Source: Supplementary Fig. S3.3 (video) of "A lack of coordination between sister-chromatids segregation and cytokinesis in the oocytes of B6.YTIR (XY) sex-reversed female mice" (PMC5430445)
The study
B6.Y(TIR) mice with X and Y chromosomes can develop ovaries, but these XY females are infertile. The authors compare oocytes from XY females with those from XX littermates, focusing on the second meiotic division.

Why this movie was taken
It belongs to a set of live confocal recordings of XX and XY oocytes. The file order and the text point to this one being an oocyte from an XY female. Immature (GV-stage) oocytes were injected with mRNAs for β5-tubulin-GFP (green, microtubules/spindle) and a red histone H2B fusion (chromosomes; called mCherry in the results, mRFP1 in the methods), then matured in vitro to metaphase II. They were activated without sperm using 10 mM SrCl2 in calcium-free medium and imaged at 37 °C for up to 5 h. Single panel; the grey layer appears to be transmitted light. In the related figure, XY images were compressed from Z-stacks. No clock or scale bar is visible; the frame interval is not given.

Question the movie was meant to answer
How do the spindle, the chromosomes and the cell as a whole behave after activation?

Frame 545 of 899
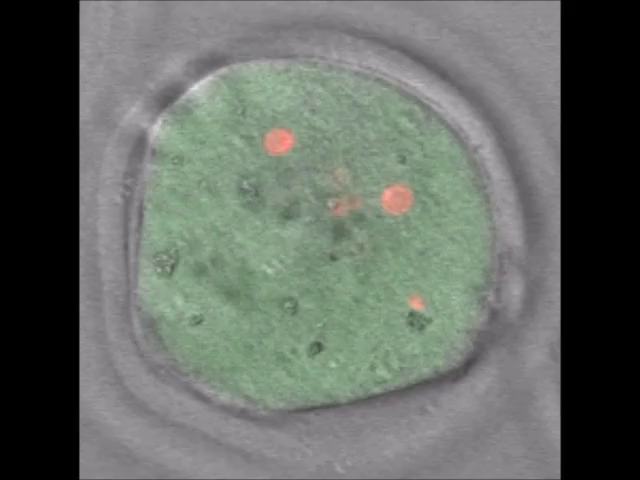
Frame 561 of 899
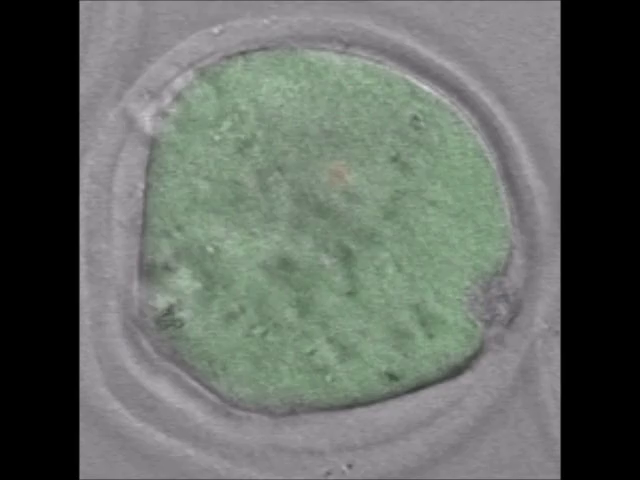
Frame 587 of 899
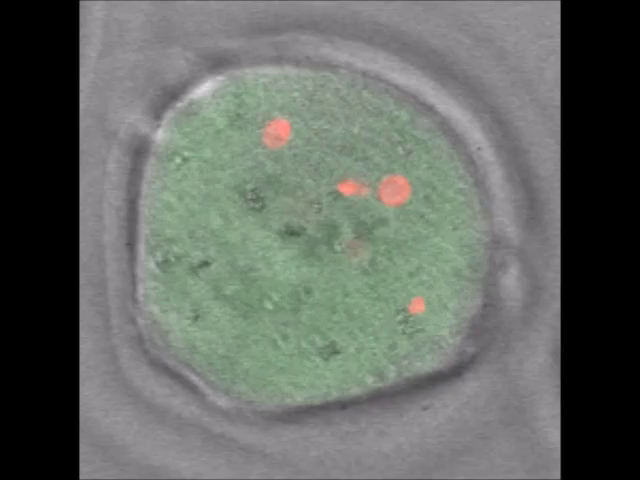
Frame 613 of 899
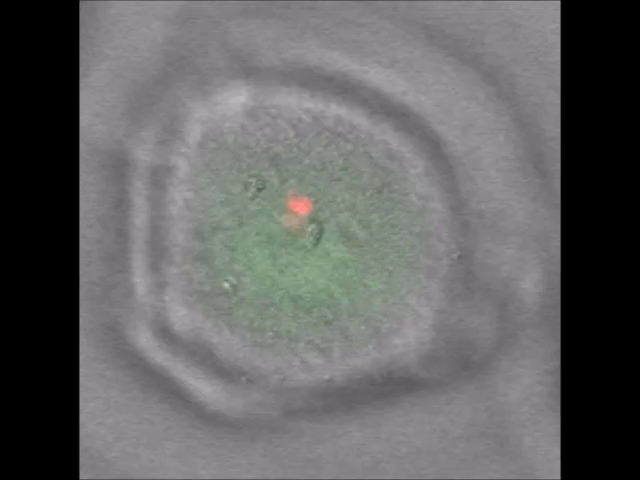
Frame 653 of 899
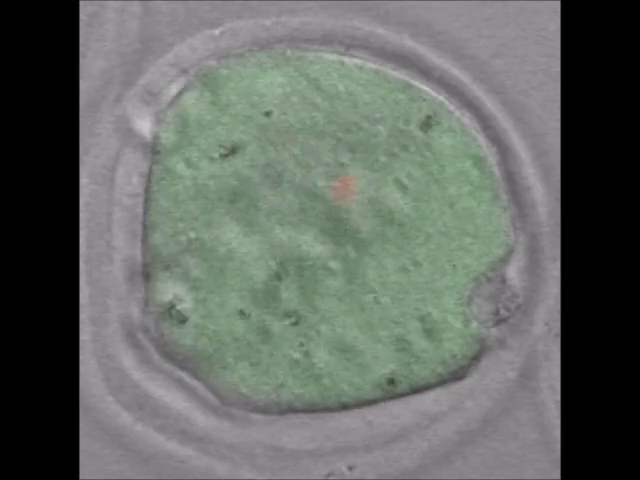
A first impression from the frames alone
Neighbouring chromatin groups decondense on different schedules in one cytoplasm, and the smallest lag most. Frames: the larger sphere becomes pale, mottled and rim-bright (587, 679, 769), while the bar beside it at a similar level stays small and intensely H2B-bright (538, 587, 679, 759, 845). The small stray piece also stays dense. Known: all share one cytoplasm, and missegregated chromosomes in other cells can acquire import-poor envelopes. Inference: nuclear maturation is limited locally, perhaps by envelope quality, chromatin amount or chromosome identity. A small group rich in heterochromatin, such as the Y, is an untested possibility.

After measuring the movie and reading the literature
Some egg chromatin stays dense beside swelling nuclei
In one mouse egg activated without sperm, scattered chromosomes formed five pale round nuclei while three clumps in the same cytoplasm stayed dense to the end of the recording, and one of those dense clumps held as much chromatin signal as a neighbour that became pale.

What could not be tested comes first: the cause. No envelope, import or chromosome marker was imaged, and the tubulin signal proved uninformative. The size rule in the title fails the one clean comparison available. The second XY egg supports the finding only by eye.

An egg leaving meiosis II normally gathers its remaining chromosomes into one pronucleus. In this XY egg the chromosomes did not separate properly, the spindle dissolved and several nuclei formed. The reader noticed that they matured unequally, and in this one egg that is real.

The movie is 24 repeated z-stacks. Following each body gives eight at the end: five pale and round, three dense (the bar, a clump touching a pale nucleus, and a stray piece). Seven could be measured. From passes 14-16 to 21-23 the four measured spheres fell to 62-69% of their H2B signal, and three of the four widened by about 30%; the bar and stray piece kept 83-84%, the clump all of it, and none of the three widened. Total signal fell similarly in all seven, so bleaching does not explain the contrast. The bar and the stray piece exceeded the neighbouring large sphere in mean signal in 10 of 10 passes, by a growing ratio. Some results go the other way: the bar and stray piece dimmed too, roughly with signal loss, and one deep sphere (F) shows no density fall once signal loss is divided out, though it widened.

The bar held at least as much H2B signal as a pale nucleus at similar depth in 10 of 10 passes. It looks small because it is compact. The stray piece is small and dense, so size may matter there; seven groups cannot exclude a weaker effect.

The bar and one pale nucleus came from a single elongated mass, and the clump and another pale nucleus from a V-shaped mass: two of two masses gave one pale and one dense product. The two groups farthest out on the spindle became pale, but only two of five products lying near its centre stayed dense, and the stray piece was far away. Position is therefore a lead, no more; incomplete wrapping of tangled chromatin is a serious rival. In S3.2 a tail on a rounded nucleus looks condensed, but my measurement of it failed, and its stray fragment is not measurably denser than the nuclei.

The nearest opened paper shows lagging chromatin in HeLa cells failing to load pores even at substantial mass. The source paper shows this egg in Fig. 6 and says only that multiple pronuclei formed. This is a new example of a known kind, from one egg. Pore, lamin B and import reporters in more such eggs, then chromosome painting, would test the cause.

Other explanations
Crowding or incomplete wrapping of tangled masses, without a spindle signal: fits C/F, E/E2 and the look of the S3.2 tail; does not fit S. No direct test possible. About 25%.
Chromatin amount ('smallest lag most'): C holds at least as much signal as pale D in 10 of 10 passes, against it; S, the smallest, is dense, for it. E cannot be used firmly, because its total includes E2 and its stack is cut off at z0. C over F is confounded by F's depth. About 12%.
Damage or poor egg condition: the egg deforms and granules gather, and the authors a check h of imaging suboptimal; this alone does not explain differences between groups. About 10%.
Chromosome identity (Y or heterochromatin): untestable without painting; C has as much signal as D, so it is unlikely to be a lone Y. About 5%.
Optical or display artefact: bleaching, depth and clipping were each checked and do not produce the contrast; the signal is a compressed colour overlay, so densities are relative only. About 5%.

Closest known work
Nearest opened: PMC5814256 (passages). Lagging chromatin in HeLa loads lamin A/C but fails to recruit pore proteins, even when its mass is substantial; PLK1 and Aurora B control this. Same: nuclear assembly differs locally in one cell and not by mass alone. Differs: fixed somatic mitosis, no decondensation time course. What is left as new: H2B density followed for separate bodies in one multi-pronuclear egg, and two connected masses each giving a pale and a dense product.
PMC8605325 (opened, passages): micronucleus size tracks lamin B1 and pore density; chromosome length and gene density affect rupture time. This partly favours the size rival. RPE-1 cells, rupture rather than decondensation.
PMC6560220 (opened, passages): DNA beads in mouse eggs acquire membrane and pores without import or lamin B, and pore density depends on position. Artificial DNA.
PMC6706241 and PMC10040841 (not opened; abstracts): Aurora B spatial control of mitotic exit. PMC6972754 (not opened; abstract): H2B-mCherry imaging of micronuclei in mouse embryos.
The searches match titles and abstracts only, so absence from print is not shown.

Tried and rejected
Bleaching (total signal falls alike in 7 of 7 groups). Depth (B, C, S compared in shared or neighbouring planes). Clipping (would hide the effect). Size ranking (no relation, n=7). Tubulin exclusion as an envelope test: reduced at pale and dense bodies alike and contaminated by the red overlay and colour blur (pass 23: A 13 against 21 around it, C 11 against 21). C as a cap on nucleus F: signal between them falls to 6-16 in passes 20, 22 and 23, so they are mostly separate late on, though planes are coarse. E2 segmentation failed. S3.2 tail density measurement failed. My first red index hid chromosomes under bright green and was used only for overview.
Needed but not possible here: absolute H2B concentration with known z-step, envelope or import markers, chromosome painting, more eggs.

